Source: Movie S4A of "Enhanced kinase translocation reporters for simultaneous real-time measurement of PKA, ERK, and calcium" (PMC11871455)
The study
The authors build fluorescent kinase translocation reporters for PKA and ERK, varying reporter size and nuclear localization signal strength, and test them in living HEK293 cells and mouse sensory neurons.

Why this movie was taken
To follow the PKA reporter in cells that also carry an ERK reporter while drugs are added one after another. The HEK293 line stably expresses ePKA-KTR1.2/tdTomato (the red channel shown), eERK-KTR1.2/emiRFP670 and ER/mTagBFP2 (neither shown here). The reporter is designed so that its split between nucleus and cytoplasm depends on PKA activity. Added in turn: forskolin (Fsk, raises cAMP) at 3 min, EGF at 23 min, H89 (PKA inhibitor) at 43 min, VX11e (ERK inhibitor) at 68 min; the on-screen label lists the drugs added. Single panel, widefield, 20x objective, 37 °C, one image per minute; printed clock 00:00:00 to 01:38:00 (h:min:s). No scale bar is visible in the frames supplied.

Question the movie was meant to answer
Does the distribution of the red reporter within cells change over the drug series, and if so when and in which direction?

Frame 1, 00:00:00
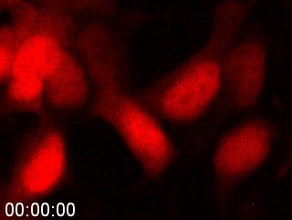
These HEK293 cells carry ePKA-KTR1.2 fused to tdTomato, a reporter that shuttles through nuclear pores. In kinase translocation reporters generally, a kinase substrate sequence is coupled to nuclear import and export signals; phosphorylation weakens import and favours export, so an active kinase drives the reporter into the cytoplasm and phosphatases let it return. PKA itself is held inactive by its regulatory subunits until cAMP binds them and frees the catalytic subunits. Forskolin will raise cAMP by activating adenylyl cyclase, and H89 will later block PKA. EGF and VX11e, which switch ERK on and off, test whether this reporter ignores the other pathway.

Before any drug, PKA activity is probably low, because the reporter sits mainly in the nuclei: most cells show a bright oval nucleus surrounded by much dimmer cytoplasm that tapers into faint processes. Small darker patches in one nucleus are probably nucleoli, which exclude the reporter. Nuclei differ severalfold in brightness, most likely from unequal expression, so the informative measure is each cell's nuclear-to-cytoplasmic split rather than its total signal. In the crowded cluster, overlapping cells blur together in widefield, making the isolated cells the better readouts. One frame cannot show whether this distribution is steady.

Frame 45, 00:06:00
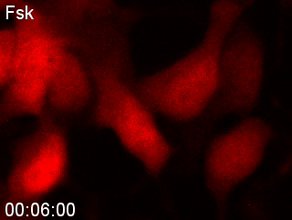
Forskolin has switched on PKA, and the cells are moving the reporter out of their nuclei. The split stayed nearly steady through the first three minutes, which answers the earlier question about baseline. One minute after the drug the nuclei have begun to dim, and by three minutes the nuclear edge is fading in several cells while cytoplasm and processes brighten. In the larger neighbour of the elongated cell, the nucleus falls by about a fifth as its cytoplasm nearly triples. That opposite change argues for redistribution: bleaching would dim both compartments. A small focus shift could soften the nuclear edge, but would not readily brighten the thin processes.

Underneath, cAMP probably rises within seconds, freeing catalytic subunits that phosphorylate the reporter. The slower step is likely nuclear transport: reporter already inside must be exported while re-import weakens, which takes minutes. The shift is still incomplete, and the bright isolated cell beside the cluster keeps a distinctly brighter nucleus. It may respond more slowly or carry more reporter for PKA to phosphorylate, but its nucleus starts at the top of the display range, so an early loss there would not show.

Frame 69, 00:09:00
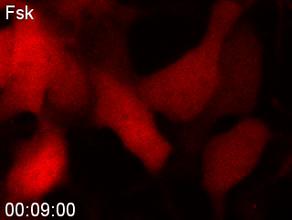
With PKA still active six minutes after forskolin, the cells keep exporting reporter, and in several of them nucleus and cytoplasm are now almost equal. The nucleus no longer stands out in the elongated central cell, its larger neighbour or the separate cell on the far side, while the neighbour's broad process has brightened. The decline is gradual from minute to minute, as expected if export steadily outpaces a weakened re-import. In widefield, the thicker nuclear region also collects light from cytoplasm above and below, so an even-looking cell may already have less reporter per volume in its nucleus.

The bright isolated cell beside the cluster now responds clearly too: its nucleus has dimmed and the surrounding cytoplasm gained signal, though the nucleus remains brighter. That favours a lag over unresponsiveness, perhaps because its larger reporter pool takes longer to phosphorylate or export. No plateau is evident yet.

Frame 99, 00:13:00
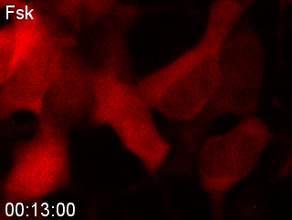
Ten minutes after forskolin, the cells have gone past an even split, and several now hold less reporter in the nucleus than in the cytoplasm. In the larger neighbour of the elongated cell and in the separate cell beyond it, the nucleus reappears from about 11 to 12 minutes as a dim oval, ringed by brighter cytoplasm. This reversal is stronger evidence for net export than the earlier evening-out, because loss of focus or bleaching could not readily turn a bright nucleus into a dark one with a clear edge. PKA probably still outpaces the phosphatases, keeping re-import weak.

Cells differ in how far they have gone. The elongated cell stays nearly even, and the bright isolated cell keeps its brightest signal centrally, though less so than before, supporting a lag. In the crowded cluster, broad nuclear regions dim while a wedge between them, probably cytoplasm, stays bright. The nuclei are still darkening, so no plateau is evident.

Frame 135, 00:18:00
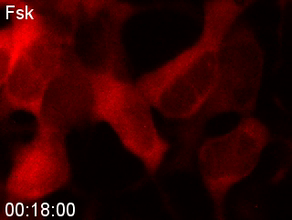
PKA remains active fifteen minutes after forskolin, and the cells continue to clear reporter from their nuclei, with no sign of return. Forskolin acts directly on adenylyl cyclase, so receptor desensitisation cannot end the signal; cAMP production probably still outpaces phosphodiesterase breakdown. The larger neighbour of the elongated cell now has a dark, sharply bounded nucleus, at less than half the brightness of its cytoplasm, and a thin brighter line across it may be a fold in the nuclear envelope that holds cytoplasm.

Slower cells are now crossing over too. In the crowded cluster, a nucleus emerges from about 15 minutes as a dim oval inside a brighter rim, and the elongated cell, nearly even before, develops a dim oval in its lower half. This supports differences in timing rather than in ability to respond. The bright isolated cell does not yet show a bounded dark nucleus, but by 18 minutes the side of it that began as nucleus has dimmed well below its bright centre. Its nucleus probably lies off centre, with thick cytoplasm overlapping part of it in widefield.

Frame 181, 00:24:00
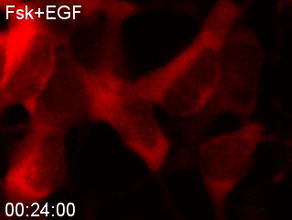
PKA stays active through the last five minutes of forskolin alone, and the slow cells finish crossing over. The elongated cell's nucleus becomes a clearer dim oval. In the bright isolated cell, the dimming on one side deepens through 20 to 22 minutes into an off-centre oval, and by 24 minutes that oval is dark beside a bright crescent of cytoplasm. This cell did respond, and its nucleus was probably partly hidden by overlying cytoplasm. Cells that were already dark change little from 18 to 23 minutes, so they may be near a plateau.

Between 23 and 24 minutes, just as EGF arrives, several cells change outline in different ways: the cluster cell narrows around a sharper dark nucleus, and the separate cell's upper corner tapers. EGF can remodel actin within minutes, but fluid addition or refocusing could contribute, and so could exaggerate the sudden contrast. The separate cell's nuclear edge has blurred, yet there is no general return to nuclei. One minute is too short to judge whether ERK signalling affects this reporter.

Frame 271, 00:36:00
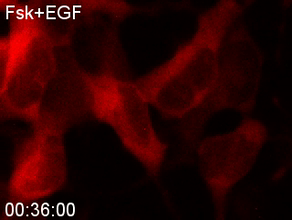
PKA activity stays high through thirteen minutes of EGF, and the cells keep the reporter out of their nuclei. EGF typically activates ERK through Ras, Raf and MEK within minutes. It did so here: the companion recording of the ERK reporter in these same cells shows that reporter leaving the nuclei from about 24 minutes and nearly even in the larger neighbour by 36. The PKA reporter shows no matching shift, since the larger neighbour's nucleus stays near 40% of its cytoplasm. EGF signalling therefore does not noticeably oppose the PKA response. An extra push outward is harder to exclude, because reporter already largely exported leaves little room for more.

The elongated cell's nucleus becomes a sharper dark oval by 36 minutes although its signal does not fall further, so a flatter cell or a change of focus is likelier than continued export. In its larger neighbour, and in the cluster, nuclei now look lobed or creased, which suggests envelope folds. The separate cell's nuclear edge stays blurred, but its broad nuclear area remains near 60% of the cytoplasm at its tip. The bright isolated cell also keeps a dark side beside its bright crescent. Both hold their split as their shapes shift, which argues against falling PKA activity.

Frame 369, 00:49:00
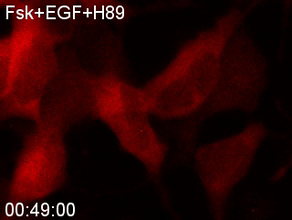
H89 has begun to reverse the PKA response, and the cells are letting reporter back into their nuclei even though forskolin is still present. The nuclei stayed dark through 42 minutes, extending the evidence that EGF does not oppose the PKA response. They changed little in the first minute after H89, but by 47 minutes nuclear edges fade, and by 49 the elongated cell and the cluster cell are nearly even. The separate cell fills in too, its nucleus rising from about 60% to 75% of its cytoplasm. The larger neighbour lags, at about 60%, with its nucleus still a visible dark oval.

H89 competes with ATP at PKA's catalytic subunit, so it acts downstream of cAMP, which probably remains high. Phosphatases can then strip the reporter faster than it is rephosphorylated, restoring import. Softer focus may exaggerate the evening-out, but nuclei gain signal as nearby cytoplasm dims, favouring re-entry. In the bright isolated cell the dark side is filling in, although the brightest patch still lies beside the nucleus. H89 also inhibits other kinases in cells that lack PKA [PMC6391403], so this reversal alone does not prove PKA specificity.

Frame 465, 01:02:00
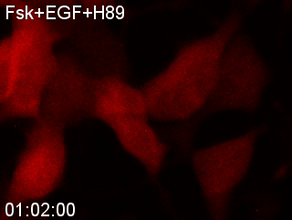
With PKA's catalytic subunits still blocked by H89, the cells keep letting reporter back into their nuclei, and the laggard catches up. The larger neighbour's nucleus fills in gradually: its dark oval is faint by about 55 minutes and only about 10 to 15% dimmer than its cytoplasm by 62. The separate cell reaches a similar point, and the elongated cell is even. The dim cell beside the cluster goes further: its nucleus, darker than its tapering cytoplasm before H89, matches it by about 55 minutes and is brighter by 62. The bright isolated cell is again brightest over its centre. The larger neighbour's far process narrows and dims, also visible with the ERK reporter, so that cell is changing shape as well as moving reporter.

Nineteen minutes of H89 have not restored the bright, sharply bounded nuclei seen before any drug. H89 may block PKA only partly while cAMP probably remains high, or re-import may be slow. Slow re-import is not inevitable: in a companion recording without EGF, a cell regained a bright nucleus within about ten minutes of H89. Bleaching could not produce this evening-out. EGF is still present, but the ERK reporter in these same cells is itself returning to nuclei under H89, so ERK activity is probably already falling, perhaps through off-target inhibition.

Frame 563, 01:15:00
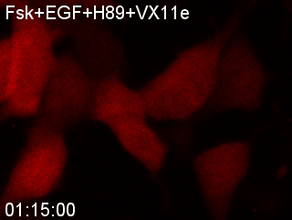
With PKA's catalytic subunits still blocked by H89, the cells hold the reporter near an even split, and adding the ERK inhibitor VX11e causes no abrupt shift. The elongated cell and its larger neighbour look much the same just before the drug and seven minutes after it. This is a weak test of ERK, because the ERK reporter in these same cells had already gone most of the way back to nuclei under H89, before VX11e arrived. Little ERK activity may have been left to block, and seven minutes is short given how slowly the cells responded to H89.

A slow drift towards the nuclei continues. The larger neighbour and the separate cell rise from about 0.9 to nearly 1.0 nuclear to cytoplasmic. The dim cell beside the cluster shows a brighter rounded centre, its nucleus, about 1.6 times its tapering lower cytoplasm. Because this drift follows on from the H89 recovery, it need not reflect ERK inhibition. The separate cell draws in its upper corner and becomes rounder, and the larger neighbour's far process shrinks to a narrow strand; both appear with the ERK reporter too, so they are shape changes. Incomplete PKA block against persistent cAMP could explain why the bright starting nuclei have not returned.

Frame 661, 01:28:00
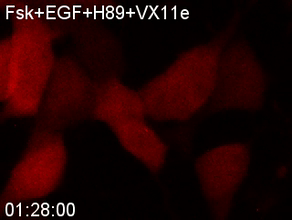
The cells are settling into a new balance, with reporter leaving and re-entering nuclei at increasingly similar rates. Twenty minutes into VX11e, the elongated cell, its larger neighbour and the separate cell are close to even, with neither dark nor bright, sharply bounded nuclei. The slow nuclear drift has nearly ended, adding only a few percent since 75 minutes. The ERK reporter still outlines a bright nucleus in the larger neighbour, so the even look of the PKA reporter is not simply lost resolution. The bright isolated cell is still brightest centrally. Slight dimming affects whole cell bodies, so bleaching or a focus change is likelier than transport.

Recovery differs between cells. The dim cell beside the cluster keeps a brighter rounded nucleus, about 1.7 times its lower cytoplasm, although the thicker cell centre adds to that in widefield. This longer hold gives no sign that VX11e moves the reporter, but ERK activity had probably fallen before it was added. After 45 minutes of H89, a near-plateau short of the starting state makes slow re-import alone a weaker explanation. Residual PKA activity, sustained by persistent cAMP and incomplete inhibition, is possible, but altered nuclear transport or cell shape could also contribute.

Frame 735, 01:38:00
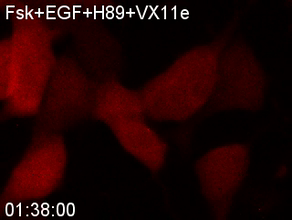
The cells hold the near-even balance for the last ten minutes, so the reporter now seems to leave and re-enter nuclei at matched rates. The elongated cell, its larger neighbour and the separate cell stay within a few percent of an even split, the dim cell beside the cluster keeps its brighter nucleus, and the bright isolated cell shows no clear shift. Slight dimming spans whole cell bodies, which fits bleaching better than transport.

Thirty minutes of VX11e therefore produced no clear redistribution, and EGF earlier caused no return to nuclei. Neither result shows that the reporter ignores EGF signalling. EGF acted when the reporter was already largely exported, and ERK activity had probably fallen before VX11e. When EGF was given first in a companion recording, this reporter partly left the nuclei over about 20 minutes, before forskolin; in HeLa cells EGF activates PKA as well as ERK [PMC5247693], so that shift need not mean ERK acts on the reporter directly. Across the series, the reporter moved out of nuclei after forskolin and partly back after H89, as expected if PKA controls its export. Residual PKA activity could explain the incomplete recovery, but without a forskolin washout or a second PKA inhibitor, altered transport or cell shape remains possible.

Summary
The PKA reporter shuttles through nuclear pores, and its balance reflects phosphorylation by PKA against removal by phosphatases. Before drugs, HEK293 cells held it mainly in nuclei, implying low PKA activity. Forskolin at 3 min presumably raised cAMP and freed PKA's catalytic subunits. Nuclei began dimming by 4 min, several cells were nearly even by 9 min, and some nuclei were darker than cytoplasm by 11 to 13 min. Slower cells crossed over by about 24 min. EGF at 23 min brought no general return, and nuclei stayed dark through 42 min. H89 at 43 min blocks PKA downstream of cAMP; nuclei began refilling by about 46 to 47 min, and the larger neighbour rose from about 0.45 nuclear to cytoplasmic to 0.9 at 62 min. A slow drift brought it to about 1.0 by 75 min and ended by about 85, with no abrupt shift after VX11e at 68 min. Most well-separated cells stopped near even, while the dim cell beside the cluster regained a brighter nucleus. Recovery was therefore partial, possibly because some PKA activity persisted, though altered transport or cell shape remains possible.

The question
Yes, the distribution changes, and the movie answers this clearly for forskolin and H89. Reporter moves from nucleus to cytoplasm after forskolin: compare bright nuclei at 0 min with dim ones at 13 min and sharply dark ones at 36 min. It moves partly back after H89, as the nearly even cells at 62 min show. For EGF and VX11e the answer is partial. Neither causes a clear general shift (36 and 98 min). The companion ERK channel of these cells shows that EGF did activate ERK, but EGF acted when the PKA reporter was already largely exported. That ERK reporter also returned to nuclei under H89, before VX11e, so VX11e had little left to block. When EGF came first, in another recording, the PKA reporter partly left nuclei before forskolin, so independence from EGF signalling is not shown. Few cells are visible, and widefield overlap obscures some nuclei.

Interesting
1. Cells respond at different speeds: the larger neighbour has a dark nucleus by 13 min, while the elongated cell is still even. PKA activation, reporter amount or nuclear transport may differ. I am fairly sure of the spread, less of its cause, because cell thickness hides nuclei and the brightest nuclei start at the top of the display range. Confocal imaging with a cAMP sensor and a nuclear marker would separate these.

2. Nuclei look creased or lobed while dark, notably in the larger neighbour at 36 min. The ERK reporter already outlines a small notch in that nucleus within the first few minutes, so the fold is partly revealed as PKA reporter leaves, though it looks deeper by 43 min. I have low confidence that the drugs cause this. Lamin imaging with and without forskolin would test it.

3. Cells change shape late: the separate cell loses its upper corner and the gap above it widens (36 to 98 min), while the larger neighbour's far process shrinks to a narrow strand. Both also appear with the ERK reporter, so I am confident they are shape changes. H89 also inhibits ROCK [PMC6391403], so contractility could change, but the cause is untested. A membrane marker, vehicle controls and a more selective PKA inhibitor would help.

